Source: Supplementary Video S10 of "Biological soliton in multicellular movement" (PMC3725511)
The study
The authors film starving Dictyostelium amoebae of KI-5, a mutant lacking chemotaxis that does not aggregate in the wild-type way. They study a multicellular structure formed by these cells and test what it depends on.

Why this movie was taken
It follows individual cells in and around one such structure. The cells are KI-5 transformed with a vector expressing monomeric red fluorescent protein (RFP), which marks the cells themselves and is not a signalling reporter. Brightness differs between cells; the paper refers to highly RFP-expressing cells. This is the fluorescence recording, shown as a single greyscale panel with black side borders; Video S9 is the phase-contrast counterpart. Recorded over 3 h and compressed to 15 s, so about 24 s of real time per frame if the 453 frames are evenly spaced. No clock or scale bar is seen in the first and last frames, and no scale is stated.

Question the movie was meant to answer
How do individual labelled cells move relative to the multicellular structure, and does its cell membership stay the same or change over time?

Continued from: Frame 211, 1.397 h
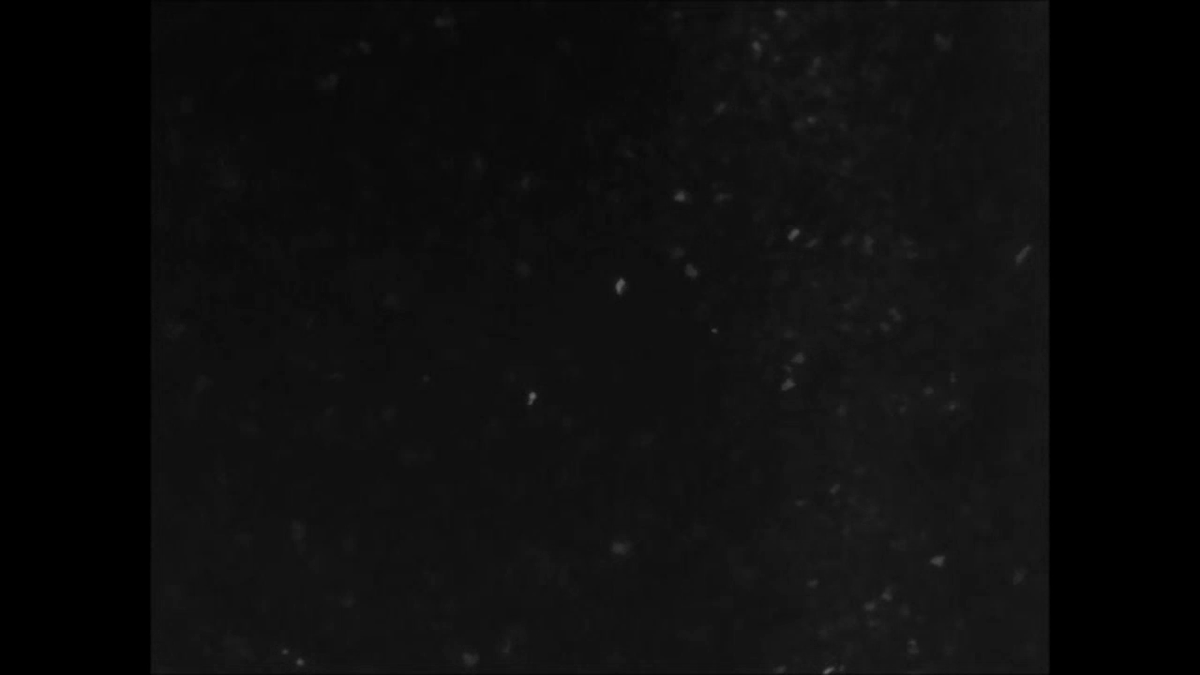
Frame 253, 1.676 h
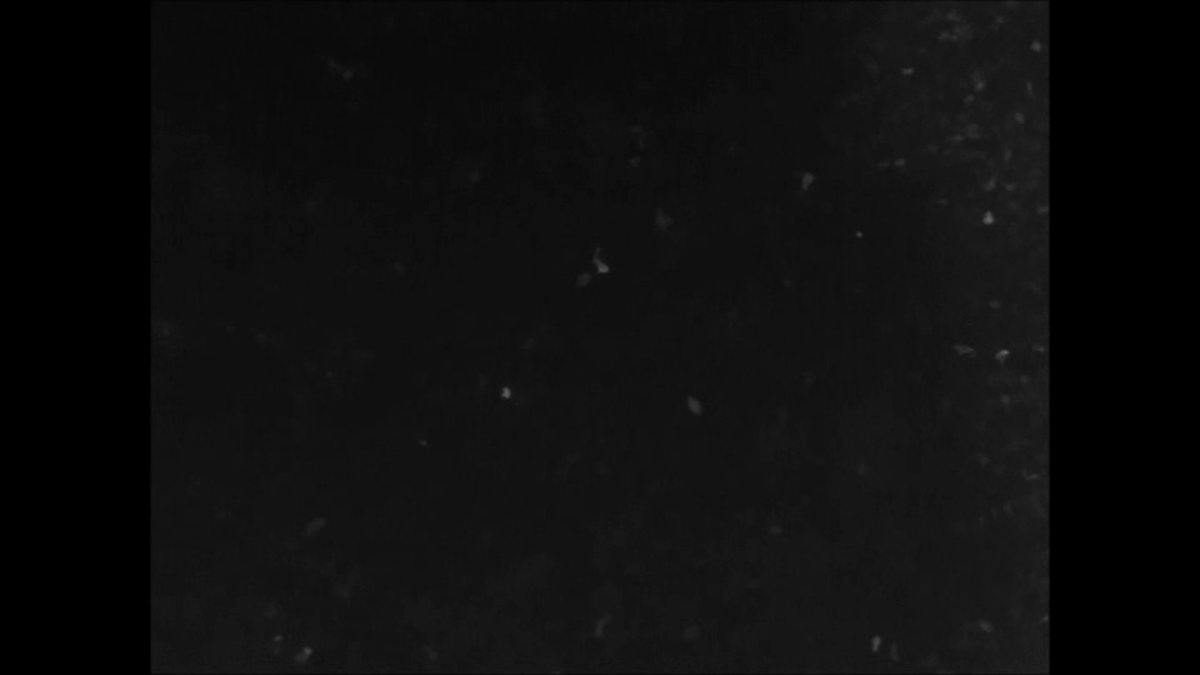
The second band keeps crawling forward and is leaving the field, while further cells drop from its rear fringe. One of these advances for about eight minutes, then turns along the margin and crawls back, ending with almost no net progress. Another bright cell near the band's end also gains little and is left behind. A third keeps the forward heading but covers only about two-thirds of a steady bandmate's distance, so cells can also fall behind simply by being slower than the band.

The two earlier leavers change shape and wander with little net travel. Neither has rejoined, which fits lost alignment with motility retained. The tiny labelled body moves forward behind the band, then turns sideways. It may be a small motile cell or a passenger on an unlabelled one, since the phase-contrast counterpart shows unlabelled amoebae throughout the ground behind the band.

The amoeba ahead first shifts slightly toward the band, then moves forward as the front arrives and is lost at the field edge, a possible recruit but not a confirmed one.

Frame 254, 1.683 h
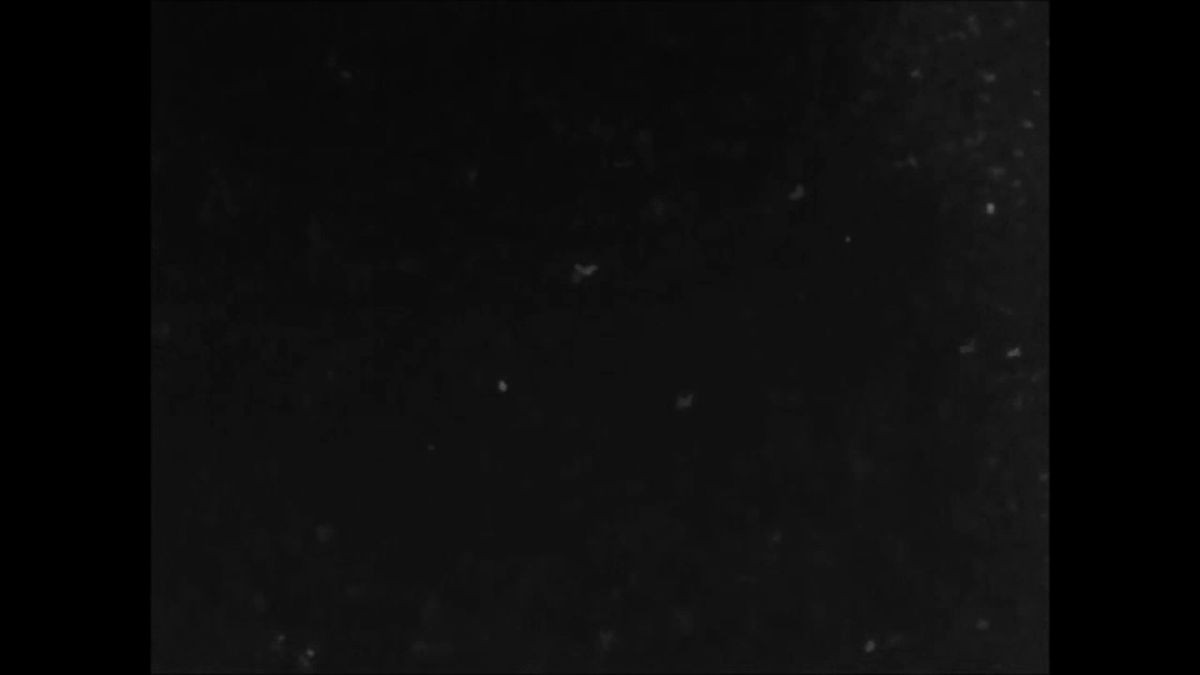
The band's remaining members and the cells it has shed are still separating, even over this single step of nominally 24 s. At the band's rear fringe, several labelled cells edge forward, including the leading one of a bright pair, whose partner gains less. One of the brightest cells instead rounds up and shifts slightly along the band, a brief sideways step too short to call a departure.

Behind the band, the cell that had turned back from its rear fringe changes shape and moves about a cell length further backward, and the tiny labelled body also shifts backward. One step cannot settle what that body is. Other amoebae outside the band move in differing directions, so drift is not responsible.

The shed cells probably still extend actin-driven protrusions but no longer share the band's heading. No new recruitment or loss is established here, so the turnover reading is unchanged.

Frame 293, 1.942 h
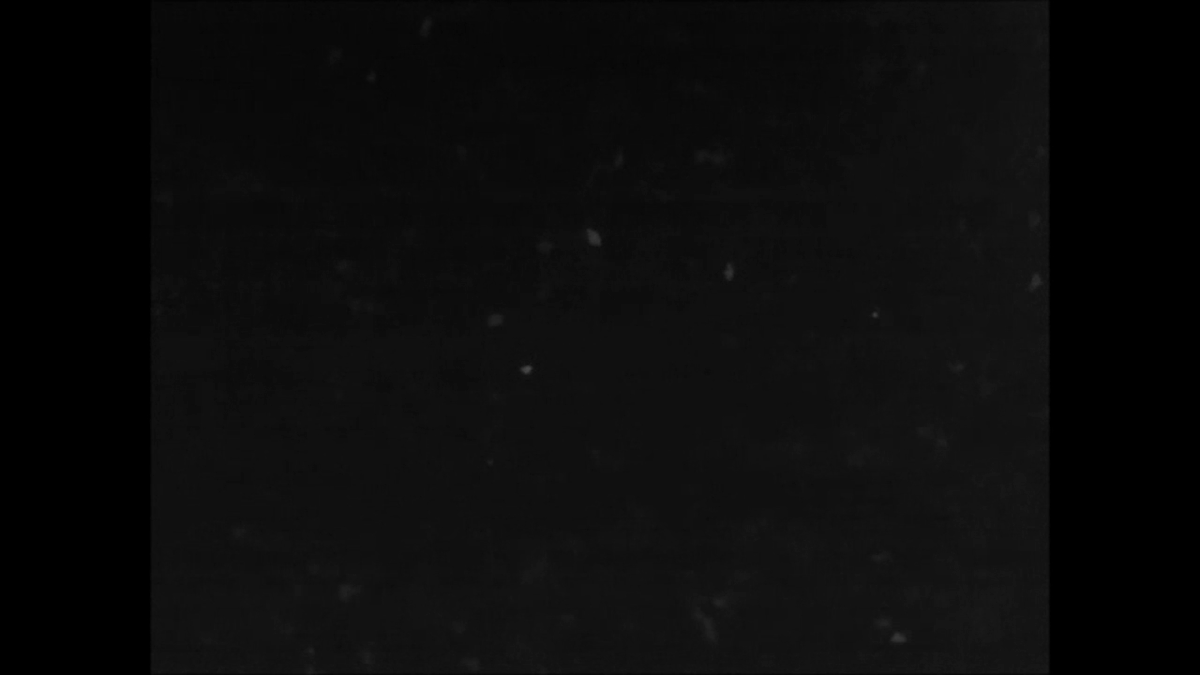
The second band has crawled out of the field, leaving a trail of labelled cells with no common heading. The bright rear tracer that stepped sideways earlier advances again and exits with the band, so it had not dropped out. In the bright pair, the leader exits within minutes, while its partner first crawls along the margin and turns forward late, ending near the field edge: probably another loss.

The cell that had turned back from the rear fringe now runs on a nearly straight path away from the departing band, about ten cell lengths in some fifteen minutes. At first it covers about twice the distance of that rear tracer, so lack of speed does not explain its loss: it has adopted nearly the opposite heading. Another shed cell also goes backward and sideways; other bright cells wander with little net travel. The departing band therefore shows no sign of drawing these cells after it, consistent with a local alignment cue. Intrinsic persistence of actin-driven protrusion could produce the straight run, though contact with unlabelled cells behind the band cannot be excluded. The backward runner passes within a few cell lengths of a bright cell without either visibly following the other. No further band has appeared.

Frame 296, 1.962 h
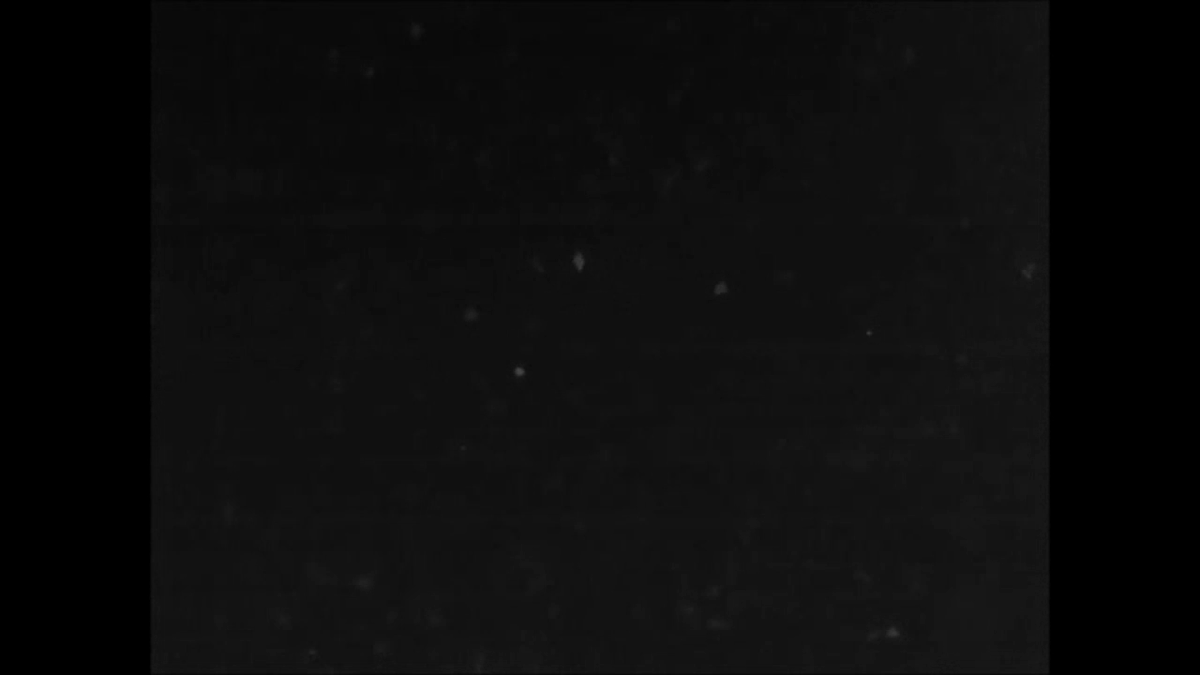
Part of the labelled population moves in a loosely shared direction, although no third band is evident. Over these 72 seconds, the two brightest amoebae in mid-field each advance about a cell length on nearly parallel paths, and two dim cells near the brighter one take similar headings. The brighter one changes outline as it goes, as expected if it remodels its actin front.

These labelled cells are several lengths apart, so they are unlikely to align one another directly. The agreement may be chance, or unlabelled neighbours may link them, since the phase-contrast counterpart shows clusters of amoebae between the labelled ones. One minute is too short to decide.

Drift is unlikely: the cell that ran back from the departed band crawls at a steep angle to this heading, a compact bright cell barely shifts, and one near the far margin goes nearly the opposite way. Two tiny labelled bodies also move on different headings, so they do not report a common flow. The shared pause midway is probably a repeated frame, not coordinated stopping.

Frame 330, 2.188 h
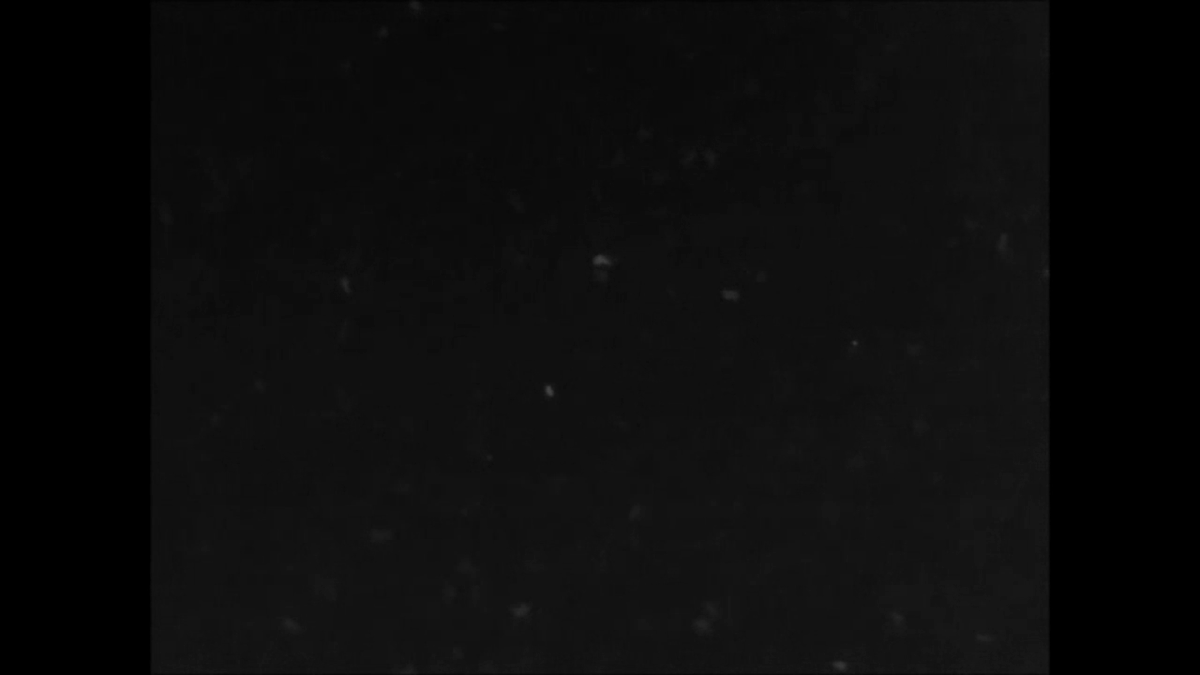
With no band in view, the labelled amoebae do not keep a common course. The loosely shared heading seen just before was short-lived. The cell that ran back from the departed band continues almost opposite to its brightest mid-field neighbour for several more cell lengths, about nine minutes, before slowing. Its persistence outside a band is therefore considerable, even though it is not aligned with others.

The brightest mid-field cell advances for five to six minutes while a dim cell trails it and closes to about touching distance. The bright cell then doubles back and the dim one ends on a different side, still close. This looks like brief following, perhaps by front-to-rear contact, but it did not sustain directed travel. That fits the idea that lasting alignment needs many, correctly oriented neighbours; contact itself is unresolved, and unlabelled cells around the pair cannot be seen here.

The compact bright cell gains only about two lengths. Such divergence is probably each cell's own actin-driven persistence, perhaps modified by contacts within its cluster, and it excludes stage drift. Faint cells can only be followed tentatively in this dark image.

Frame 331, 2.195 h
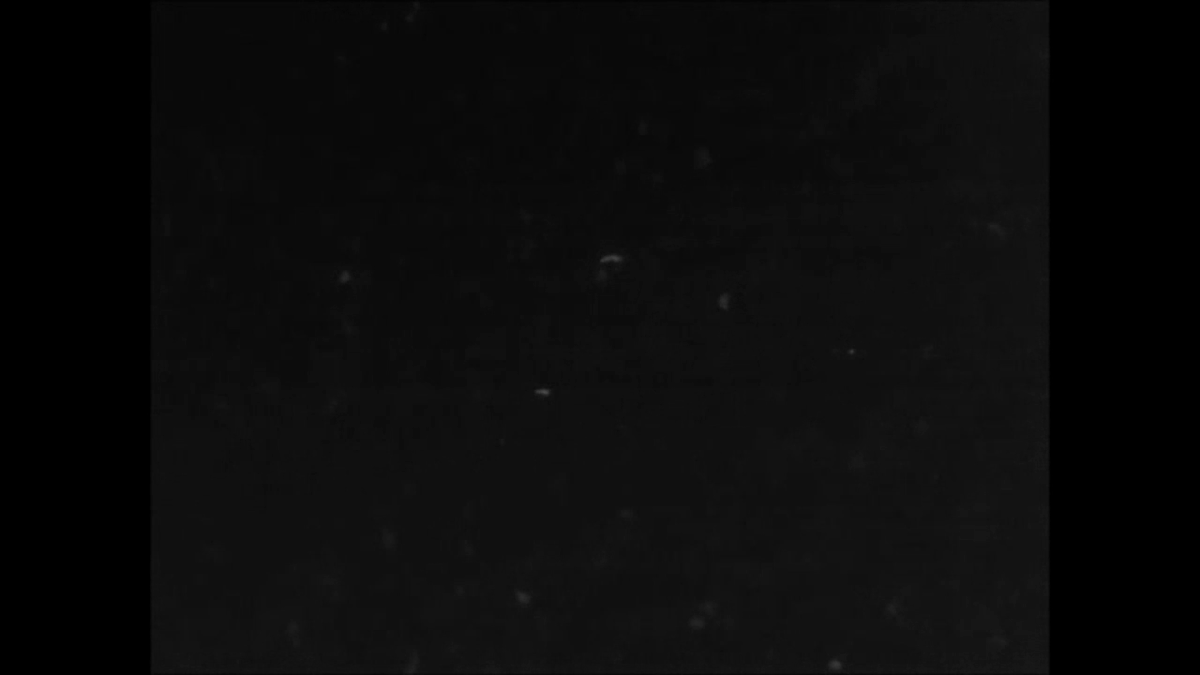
The labelled amoebae keep remodelling and turning independently, with no sign over this nominal 24-second step that a common heading is returning. The brightest mid-field cell stretches into a thin, curved shape and shifts about half a cell length, while its dim follower stays almost put. That begins to separate them and suggests that one pair's closeness does not hold a shared course, although one step cannot show a lasting parting.

The compact bright cell also elongates, on a new axis, and edges the opposite way, and a third bright cell turns its long axis by roughly a right angle with little travel. Actin probably builds new protrusions while myosin II retracts the old rear, but only cell outlines are visible.

One tiny body, if it is the same object, moves more than a cell length, outpacing the bright cells, while another shifts only about half that or less. Passive carriage by an unlabelled amoeba, or drifting debris, therefore remains possible for the faster one.

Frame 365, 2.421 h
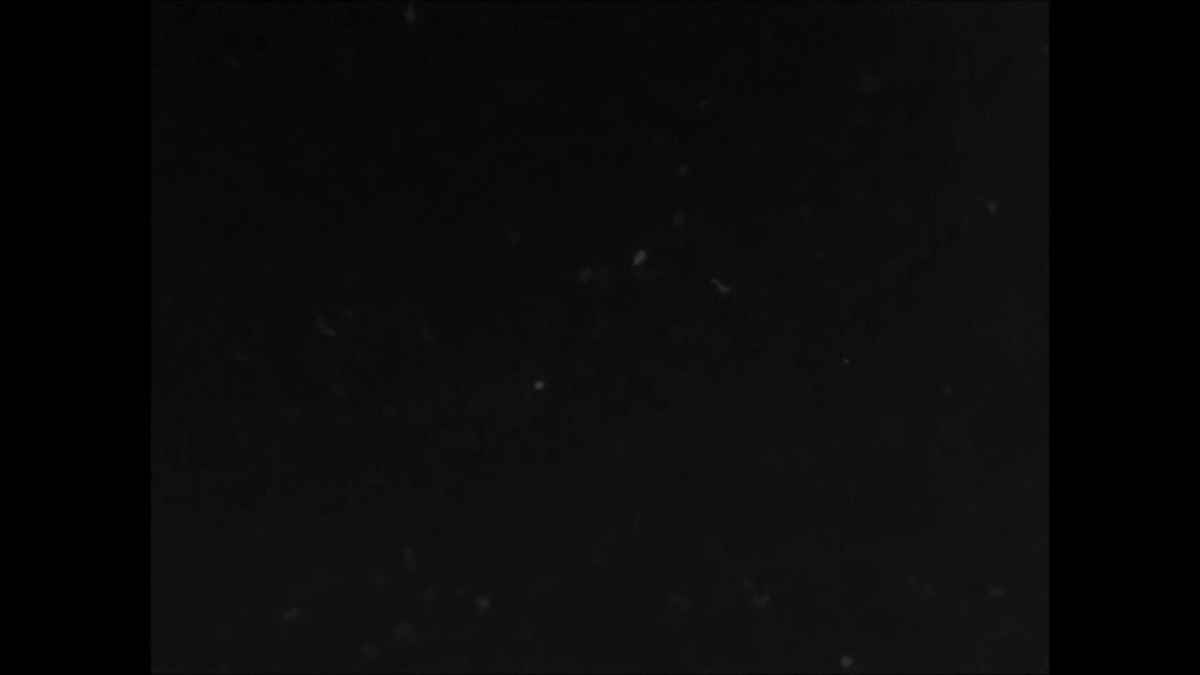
The labelled amoebae now mostly turn and change shape in place, so in the absence of a band their motility produces little net travel. Over nearly 14 minutes the brightest mid-field cell gains only about one and a half cell lengths, almost all in the first four or five minutes, then reorients repeatedly. The third bright cell makes a short early move and stays near its new position, stretching and bending. A dim cell nearer the crowded end of the field crawls out and loops most of the way back. These cells probably keep extending competing actin protrusions without one front staying dominant; the clusters they sit in, visible in the phase-contrast counterpart, may also confine them.

Not all are slow: one cell off to the side, probably the one that ran back from the departed band, travels about two and a half to three lengths, mainly in the second half. It has left its straight course, so that polarised run was temporary too. The compact bright cell instead rounds up and nearly stops, perhaps a pause in protrusion or weaker attachment; no division is seen.

The dim follower, tentatively identified, is now a few lengths behind its former partner, so their pairing was transient. No new band is evident.

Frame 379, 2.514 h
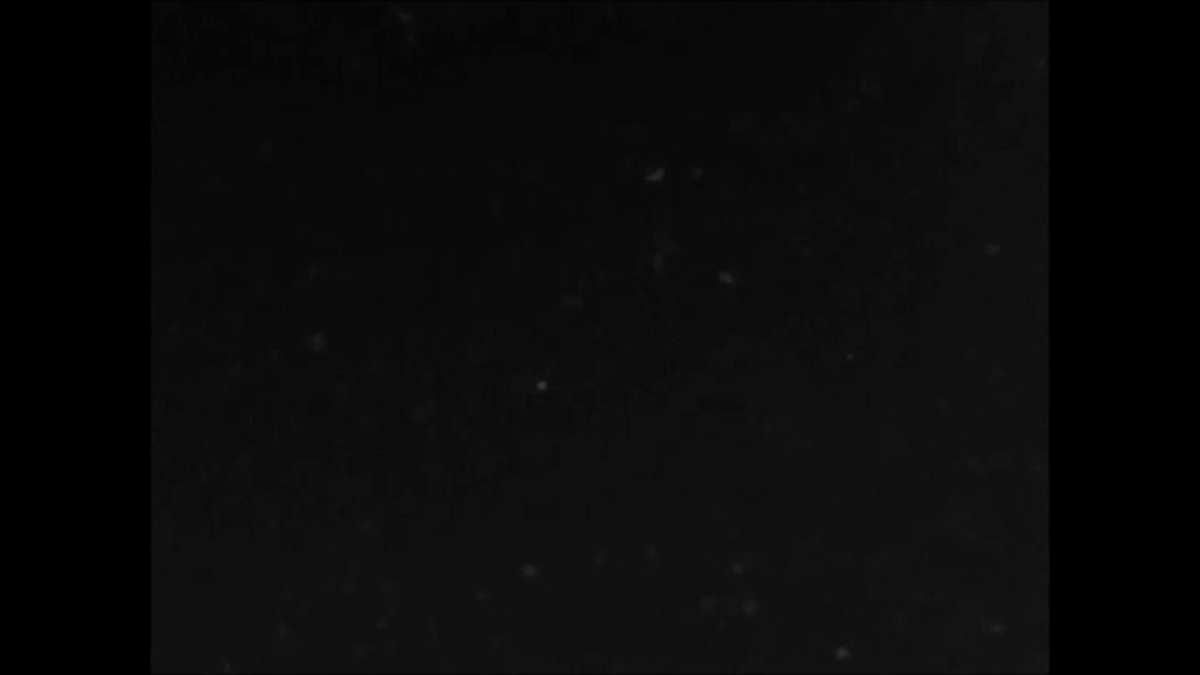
The brightest mid-field amoeba has left its reorienting phase and started a persistent run, so its small net travel before was a pause in directed crawling, not a loss of motility. It holds position for about the first minute, then advances roughly four cell lengths on a nearly straight course. Probably one of its competing actin fronts became dominant while myosin II retracted the rear.

A dim amoeba coming the other way passes within about a cell length, and both keep their headings. Closeness therefore did not align this pair, which fits the view that lasting alignment needs sustained, correctly oriented contact; true contact is unresolved.

Others act independently. The third bright cell moves out and comes partly back, while the compact one stays put and changes outline slightly. Near the crowded end, one cell crawls about three lengths inward as a fainter one moves outward. With no shared heading there, no new band is evident, though faint cells may be missed.

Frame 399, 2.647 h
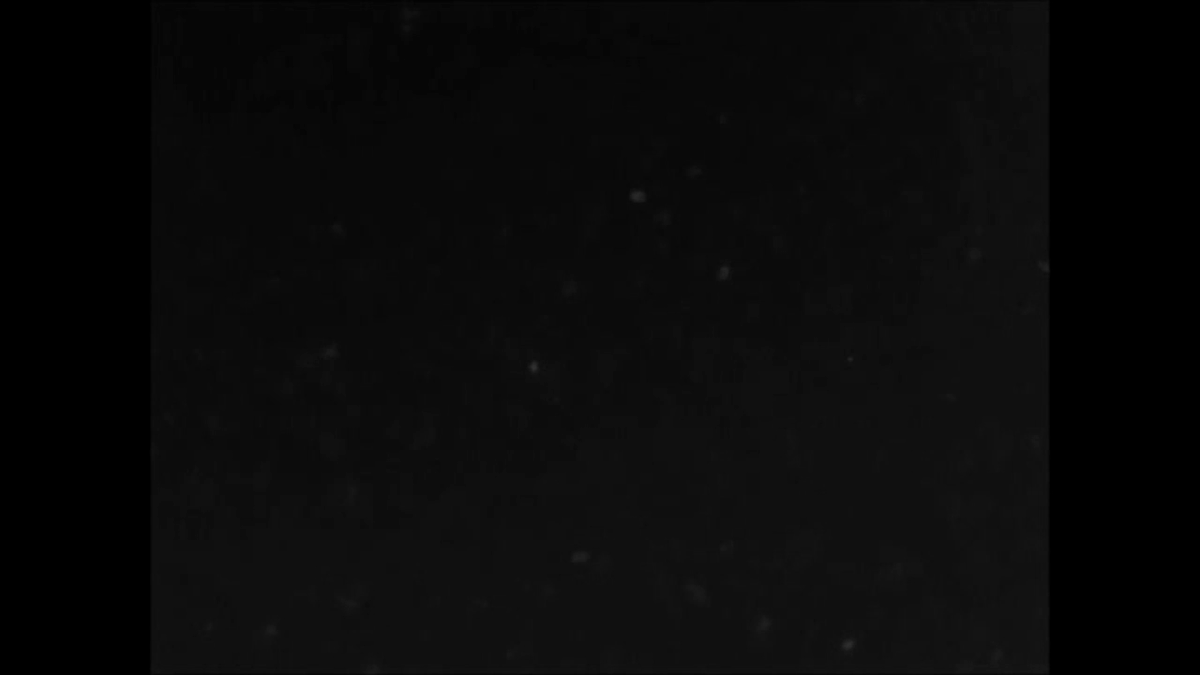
The labelled amoebae again switch independently between short runs and turning in place, so the brightest mid-field cell's persistent run was a temporary polarised state. This cell now turns and crawls back about two cell lengths, roughly opposite to its run, over about five minutes, then shifts slightly again and rounds up. Its dominant actin front has probably collapsed and been replaced on another side, leaving several protrusions to compete again.

The third bright cell steps out and comes most of the way back. The compact one repeatedly changes outline and makes two small moves, totalling about one length, so its near-stop was a lull in motility, not death. Toward the crowded end, another cell reorients for about a minute, runs roughly three lengths across the ground, then turns and slows.

These phases are not synchronised and the headings differ, so no shared cue is evident. A tiny labelled body barely shifts, which argues against stage drift. No new band appears, though dim cells remain hard to follow.

